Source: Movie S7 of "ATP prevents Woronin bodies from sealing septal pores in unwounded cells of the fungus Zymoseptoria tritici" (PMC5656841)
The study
The authors use electron microscopy and live imaging to study Woronin bodies in the wheat pathogenic fungus Zymoseptoria tritici. Its cells are separated by septa, each with a small central pore. Woronin bodies are small organelles near these pores, known from other fungi to be involved in plugging them after injury. The authors rupture single cells with a 405 nm laser pulse (200 ms) and film the septum next to the wound.

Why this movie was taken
It follows Woronin bodies on both sides of a septum when one cell is ruptured. They are labelled with ZtHex1-eGFP (major Woronin body protein fused to green fluorescent protein), shown in greyscale. Each strong signal beside a septum probably represents several Woronin bodies that light microscopy cannot separate; weaker signal lies in the cytoplasm. Five panels, #1 to #5, show different cells; the label "Injured cell" is at the bottom (the published caption says left). No drug treatment is mentioned. The clock shows seconds and milliseconds, 0 to 9.932 s over 100 frames; the exact moment of the pulse is not stated. Scale bar 1 µm.

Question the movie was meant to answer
How do the Woronin body signals on each side of the septum behave after one cell is ruptured?

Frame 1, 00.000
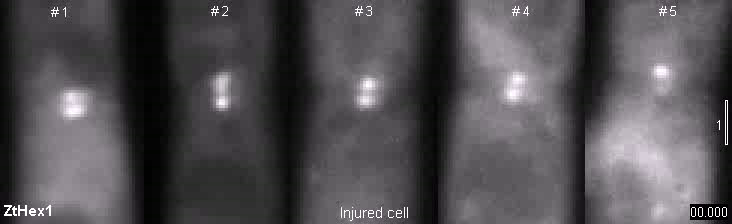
Each hypha of *Z. tritici* is a chain of cells that share cytoplasm through a small pore in each septum. That continuity lets material pass between neighbours, but it also means a burst cell could drain the next one. Woronin bodies guard against this. In other ascomycetes they are peroxisome-derived organelles with a dense core of self-assembled Hex1, tough enough to plug a pore, and they are often tethered nearby. The experiment asks whether rupturing the lower cell shifts the Woronin bodies on either side, and whether the wounded and surviving cells' sets behave differently.

At clock zero the Woronin bodies are at their stations. In #1 to #4, ZtHex1-eGFP is concentrated in two closely apposed spots, most likely one cluster in each cell, with the unlabelled septum and pore inferred to lie between them. The two cells thus appear similarly equipped. In #5 the surviving cell's cluster is strong and the injured cell's is faint, so these septa do not all start out balanced.

Weaker ZtHex1 signal still fills the cytoplasm of the lower cells, notably in #1 and #5, so those cells have not obviously emptied. This suggests a state before or very near rupture, though one frame cannot time the pulse.

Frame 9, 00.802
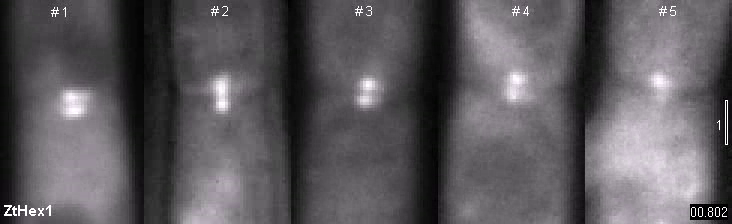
The target cell in #5 has probably been hit, and its septum is starting to yield toward it before any collapse. Its ZtHex1 background rises between about 0.3 and 0.5 s, and so does the glow outside the hypha, as expected for pulse light, while the cell keeps its width. From about 0.5 s the septum shows as a faint dark line that shifts toward the injured cell. The neighbour's cluster moves about 0.2 µm the same way, and its faint partner, lost for a moment in the glow, reappears about 0.2 µm farther on. The pair therefore seems to creep with the septum, as if pressure in the target cell were falling a little. A small extra approach of the neighbour's bodies to the pore could be hidden in this, and plugging is not shown.

In #2, signal roughly triples deep in the target cell within a single 0.1 s frame and also rises above the septum and around the hypha, which fits pulse light better than released ZtHex1. The same exposure already shows a narrower lower cell, and the neighbour's cluster is displaced and smeared toward its partner, so rupture probably begins during this frame.

Clusters in #1, #3 and #4 hold position, so the cells do not appear to be wounded at the same clock time.

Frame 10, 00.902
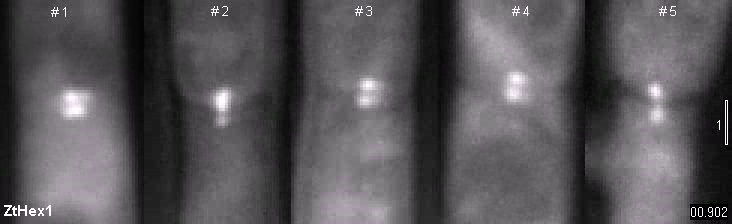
The injured cells in #2 and #5 have now lost turgor, and their still-pressurised neighbours push the shared septa toward the wounds. Within one 0.1 s step the lower cell in #5 narrows from about 2.3 to 1.8 µm and dims. Its septum is a dark line between the two clusters, displaced toward the wound, and in #2 the neighbour's end is now a convex rim. The Woronin bodies ride with it: in #2 both clusters end about 0.4 µm from their starting positions, with their spacing nearly unchanged, so most of this is septal bulging rather than travel through the pore.

The ZtHex1 signal is also redistributed. In #2 the injured-side cluster, as bright as its partner before, drops by about a third while the neighbour's strengthens. In #5 the opposite happens: the injured-side spot, faint from the start, becomes roughly twice as strong. Bodies may have gathered, turned into focus or crossed the pore; this single focal plane cannot separate these.

In #3, patches brighten deep in the target cell, with glow beside it, probably the pulse, while its clusters stay put. #1 and #4 show no comparable collapse. Nothing yet shows a sealed pore.

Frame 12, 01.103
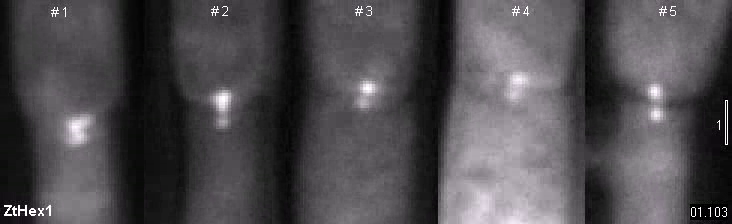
The cell in #1 now bursts, and turgor in its neighbour drives the septum and Woronin bodies toward the wound. Its cytoplasmic signal rises over the preceding 0.3 s, probably pulse light; then the injured cell narrows from about 2.1 to 1.6 µm, mostly within one 0.1 s step. The neighbour's cluster moves about 0.65 µm and the injured-side cluster about 0.55 µm, so the two are pressed slightly closer together. This could be the neighbour's bodies closing on the pore, but it is near the limit of what these blurred clusters can show.

The cell in #3 has been disturbed but not emptied. The bright patches deep inside it fade, as expected for pulse light, and it keeps its width of about 2.4 µm. Its pair of clusters begins to creep toward it, by about 0.1 µm so far, and the injured-side one fades by about a quarter, from loss of bodies or tilting out of focus. A small leak that lowers its pressure only partly would fit.

In #2 and #5 the septa and clusters hold their new positions, so bulging is a quick step to a new balance. Injured-side bodies remain despite that collapse, which probably reflects tethering. In #4 the target cell brightens sharply without collapsing, probably its pulse. Pore sealing remains unproven.

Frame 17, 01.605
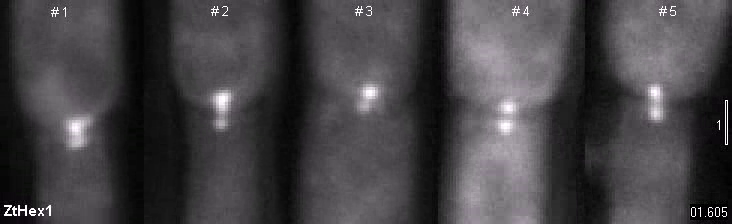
The target cell in #4 now bursts, and its septum and Woronin bodies are driven toward the wound. Its brightest patches had faded by about 1.3 s, and between 1.1 and 1.4 s its clusters crept about 0.1 µm toward it without narrowing of the cell, so the wall probably held for a few tenths of a second after the presumed pulse while some pressure was lost. At about 1.5 s, three ZtHex1 spots span the old and new cluster positions, which probably means the bodies jumped during that exposure, though a brief stretching of the clusters is possible. By 1.6 s the injured cell has narrowed from about 2.8 to 2.0 µm and dimmed, its neighbour's end bulges convexly, and two distinct clusters sit about 0.6 to 0.7 µm further toward it, one on each side of the septum. Moving as a pair again favours turgor bulging the septum over travel through the pore.

In #3 the pair has crept to about 0.2 µm from its start and then nearly stopped, with the target cell still at full width, so this cell remains mostly pressurised.

In #1, #2 and #5 the bulges hold. Injured cells in #1 and #5 dim further, suggesting lingering glare or leakage. The neighbours have not collapsed, consistent with restricted flow, but sealing is not shown.

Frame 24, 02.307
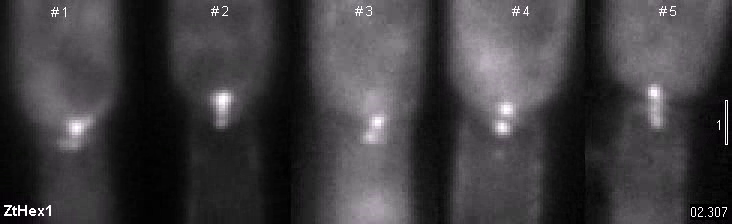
The injured cell in #3, the last of the five, now loses turgor, and its neighbour drives the septum and Woronin bodies about 0.6 µm toward the wound. Its cytoplasm brightens from about 2.0 s, together with the glow outside it, probably from a second pulse; then, within one 0.1 s step, the cell narrows from about 2.5 to 1.8 µm and both ZtHex1 clusters jump together. A faint trace at their old position probably means the jump happened during the exposure. The earlier disturbance had moved this septum only about 0.2 µm, so it probably caused limited damage.

Elsewhere the injured cells go on dimming, over a few tenths of a second in #4 and abruptly in #2. In #2 the neighbour and the surroundings dim in the same step, so part of that is fading stray light rather than leakage. In #4 a faint ZtHex1 speck emerges about 0.4 µm beyond the injured-side cluster and drifts about 0.2 µm farther into the emptied cell, perhaps a single loosened body. In #1 and #5 the injured-side cluster weakens while its partner stays strong, hinting at loss or rearrangement, though defocus is possible. The neighbours keep their cytoplasmic signal and rounded ends, consistent with restricted pore flow.

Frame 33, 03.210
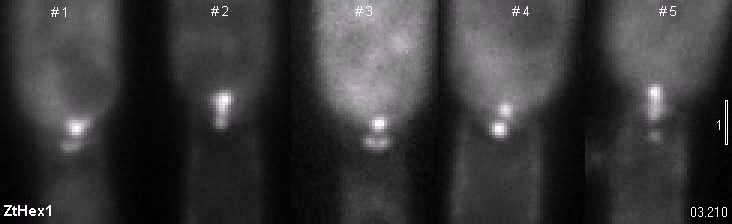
The injured cells have lost their pressure, and their Woronin bodies now rearrange locally while those of the surviving cells hold position. In #3, the injured-side cluster spreads sideways along the septum over about half a second, ending as two spots roughly 0.25 µm apart, beneath a compact, stationary cluster in the neighbour. This supports each signal containing several bodies, though they could also be rotating into view.

In #5, a weak ZtHex1 spot breaks away from the elongated signal at about 2.4 to 2.6 s and moves about 0.3 µm farther into the injured cell. It slows steadily, from roughly 0.8 to 0.2 µm/s, as a small body would if a brief outflow died away or a stretched tether took up the load. It is probably one or a few loosened bodies; their passage through the pore is not visible. The stray speck in #4 drifts a little farther and fades from view.

Injured #3 dims further, while its neighbour stays rounded and brightens over about 0.3 s around 3.0 s, more likely an imaging change than new protein. No surviving cell drains, consistent with restricted pores.

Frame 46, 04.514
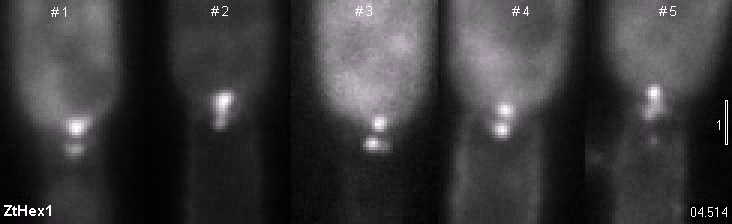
The surviving cells stay pressurised while the Woronin bodies beside their septa hold still. All five neighbours keep rounded ends and cytoplasmic ZtHex1 signal, more than two seconds after the last collapse. A freely open pore would probably have let that pressure fall, so restricted flow is increasingly likely, though the plug itself is not resolved.

The rearrangement is on the injured side. In #1 that cluster slowly backs away from its stationary partner, the gap between them growing from about 0.38 to 0.49 µm, and in #3 it widens from about 0.42 to 0.47 µm. A lengthening tether, a trace of residual outflow, or the injured cell's membrane pulling back could each do this. In #3, the two similar spots also become unequal by about 3.6 to 3.8 s, one brightening as its partner fades: bodies may be regrouping, or the cluster may be tilting in the focal plane. In #1 and #4 the injured-side cluster shifts slightly to lie more directly beneath its partner. In #5 the loosened spot slows to a near stop and weakens, while the neighbour's compact spot holds.

Injured #3 loses its remaining cytoplasmic patch, consistent with continued emptying.

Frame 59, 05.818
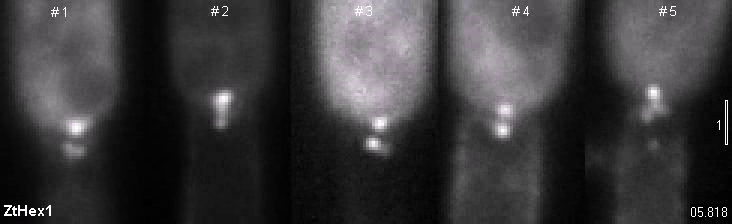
The wounded hyphae have settled close to a steady state: the surviving cells hold their pressure, and their Woronin bodies stay fixed beside the septum. All five neighbours keep rounded ends and cytoplasmic ZtHex1 signal, and no cluster makes another large jump. This extends the evidence for restricted pore flow to more than three seconds after the last collapse, still without showing the plug itself.

The injured-side bodies remain slightly looser. In #1 their cluster widens along the septum from about 4.9 s, and in #5 the signal below the neighbour's compact spot splays into two short arms, as expected if several bodies shift within a loose group, though rotation or defocus could look similar. The detached spot in #5 edges only about 0.1 µm farther from the septum in more than a second, so any flow that carried it earlier has almost died away.

In neighbour #1, a rounded region poor in ZtHex1 becomes clearer near the septum, probably a vacuole or nucleus drifting into focus, which suggests intact internal organisation.

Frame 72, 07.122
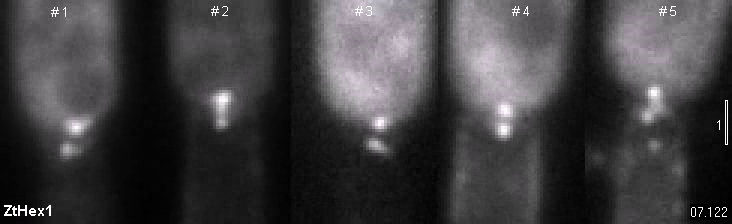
The surviving cells still hold their pressure nearly five seconds after the last collapse, while the injured cells' Woronin bodies keep shuffling within a few tenths of a micrometre of the septum. In #5, the two short arms below the neighbour's compact spot become unequal: one gradually brightens into a distinct spot, though a thin bridge of ZtHex1 still links it to the neighbour's spot. In #1 the widened injured-side cluster gathers toward one end, about 0.2 µm to the side, and in #3 the unequal pair merges into one slanted streak.

Sideways, these slow changes have no common direction and fit small bodies jostling on a loose tether, probably by thermal motion, since a burst cell is unlikely to power transport; rotation or slight defocus could contribute. Along the hypha, however, there is a weak trend: in #3 the injured-side group is still backing away, now about 0.5 µm from its partner against about 0.37 µm just after collapse, and in #1 it has settled at a similar distance. In other ascomycetes Woronin body tethers are elastic, because bodies pulled away recoil to the septum (PMC2690989), so a stretched or slack tether could explain this. A very small outflow could too, but the detached spot in #5 no longer moves, which argues for little flow through that pore.

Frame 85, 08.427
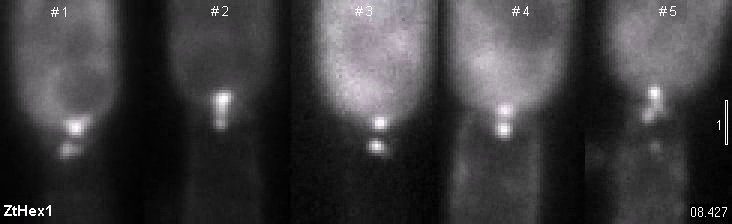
The surviving cells remain pressurised about six seconds after the last collapse, and the Woronin bodies stay at their septa with almost no net movement in this interval. All five neighbours keep rounded ends and cytoplasmic ZtHex1, so the hyphae are still in their new mechanical balance, as expected if flow through the pores is restricted.

The clearest change is again on the injured side. In #3 the slanted streak draws into a compact spot by about 8.0 s, almost directly below the neighbour's stationary cluster. Having spread, split and regathered over about five seconds while backing off by only some 0.15 µm, this group behaves like several bodies held loosely, though it may partly be turning in the focal plane. In #1 the injured-side cluster becomes broader and weaker again, so its earlier compaction was not lasting.

In #5 the detached spot fades slightly in place, more likely through defocus or bleaching than outflow. The seal itself remains unresolved.

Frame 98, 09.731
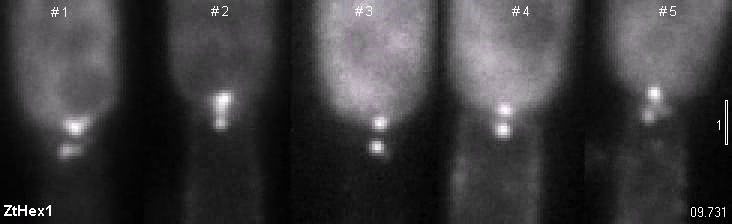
The surviving cells hold their pressure to nearly the end of the recording, more than seven seconds after the last collapse, and the Woronin bodies keep their places on both sides of each septum. In the neighbours, clusters stay fixed beneath rounded ends. Cytoplasmic ZtHex1 dims slightly in #3 without any change in cell outline, which suggests bleaching or slow internal mixing rather than drainage.

Most of the remaining change is in #5. The detached spot loses almost half its contrast within about 0.2 s near 9.0 s and persists as a faint trace in the same place; so abrupt a loss fits a body slipping out of focus better than bleaching or outflow. The weaker of the two arms below the neighbour's spot flickers and dims, so this group remains loose, although defocus could explain that as well.

Overall, the Woronin bodies made one fast joint shift as each septum bulged. Afterwards the neighbours' clusters stood still, while injured-side bodies adjusted locally and, in #1 and #3, slowly backed off by about 0.15 to 0.2 µm. Restricted pore flow best explains the neighbours' survival, but this movie does not resolve which bodies, if any, plug the pore.

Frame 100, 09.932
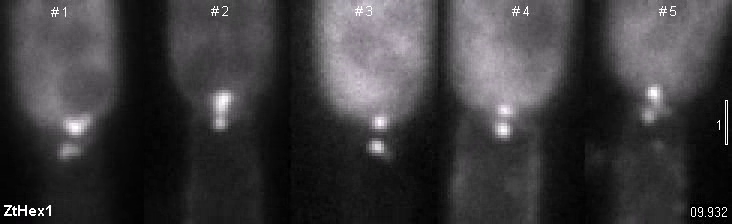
The system does not visibly change over these last 0.2 s. The surviving cells keep their rounded ends and cytoplasmic ZtHex1, and both sets of Woronin bodies stay beside their septa. The faint tail on the injured-side cluster in #3 and the slightly dimmer neighbour's cluster in #4 are small enough to be flicker or slight defocus. The weak trace of the detached spot in #5 still lies where it settled, which again suggests little outflow at that position.

The movie therefore ends with the surviving cells still under pressure. Their Woronin bodies moved mainly with the bulging septum, while the injured cells' bodies stayed nearby and rearranged more freely. In other rupture experiments on this fungus, bodies closed the pore from the intact side in about 85% of cases and from the injured side in the rest; the bodies are about 130 nm wide and the pore about 41 nm (PMC5745230). Either route would fit the neighbours' survival here. These clusters are too blurred to show a body seated in the pore, and other pore-blocking material could contribute.

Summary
Neighbouring cells of a *Z. tritici* hypha share cytoplasm through a septal pore, so a burst cell could drain the next unless flow is stopped. At the start, ZtHex1 clusters flank each septum, clearly paired in #2 to #4, closely packed in #1 and faint on the injured side in #5. The target cells lose turgor at different times: #2 at about 0.8 to 0.9 s, #5 at about 0.9 s, #1 at about 1.0 to 1.1 s, #4 at about 1.5 s and #3 at about 2.3 s. In #3, #4 and #5 the pair of clusters first creeps 0.1 to 0.2 µm toward the target cell while that cell is still wide. Then, mostly within one 0.1 s step, the injured cell narrows and dims and its pressurised neighbour bulges the septum toward the wound. The clusters ride with it, by roughly 0.45 to 0.9 µm in all.

Afterwards the neighbours' clusters hold position. Injured-side bodies spread, split and regroup locally (#3, 2.5 to 8 s; #5), back away from the septum by about 0.15 to 0.2 µm in #1 and #3, and weak spots separate in #4 and #5. All neighbours keep rounded ends and cytoplasmic signal to 9.932 s, so pore flow is probably restricted.

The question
The movie answers this partly. It clearly shows that both signals shift together toward the wound as turgor falls, then stay near the septum (compare 00.000 with 01.103 for #2 and #5, and with 03.210 for #1, #3 and #4). Changes in their spacing during the jump, 0.15 µm or less where it can be measured, are small beside the jump itself, so most of the shift is septal bulging; a companion recording with the septal membrane labelled shows the same creep and jump. The surviving cell's cluster then holds steady, while the injured side's rearranges and in two cells recedes (03.210, 07.122, 09.932).

It does not show which bodies enter or plug the pore. In this fungus bodies lie only 100 to 300 nm from the pore (PMC5745230), so the sealing move could be hidden within these blurred clusters, and septum and pore are unlabelled. The shift of brightness between sides at collapse (injured side weaker in #1 and #2, stronger in #5) may reflect regrouping, focus or passage through the pore.

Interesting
First, injured cells narrow strongly, in #4 from about 2.8 to 2.0 µm. Glare is not the cause, because labelled plasma membranes in companion recordings narrow by about 40%. The lateral wall may be stretched elastically by turgor, or the membrane may pull inward; confidence in the cause is low. A wall stain and osmotic shock without wounding would test this.

Second, injured-side bodies remain by the septum after collapse, yet jostle and slowly back off. A passive, elastic tether, as described in other ascomycetes (PMC2690989), could survive rupture and lengthen; confidence is moderate because rotation, defocus or a trace of outflow can look similar. One could track the bodies in three dimensions, deplete ATP, or delete a Lah-like tether.

Third, collapse often lags the presumed pulse, by about 0.4 to 0.5 s in #4 and #5, and #3 survived a first disturbance near 0.9 s before bursting at 2.3 s. The slow creep during the lag suggests a small leak before the wall fails. Confidence is moderate, because pulse times are inferred from glow. Recording the laser trigger, varying pulse energy and adding a membrane-impermeant dye would test it.

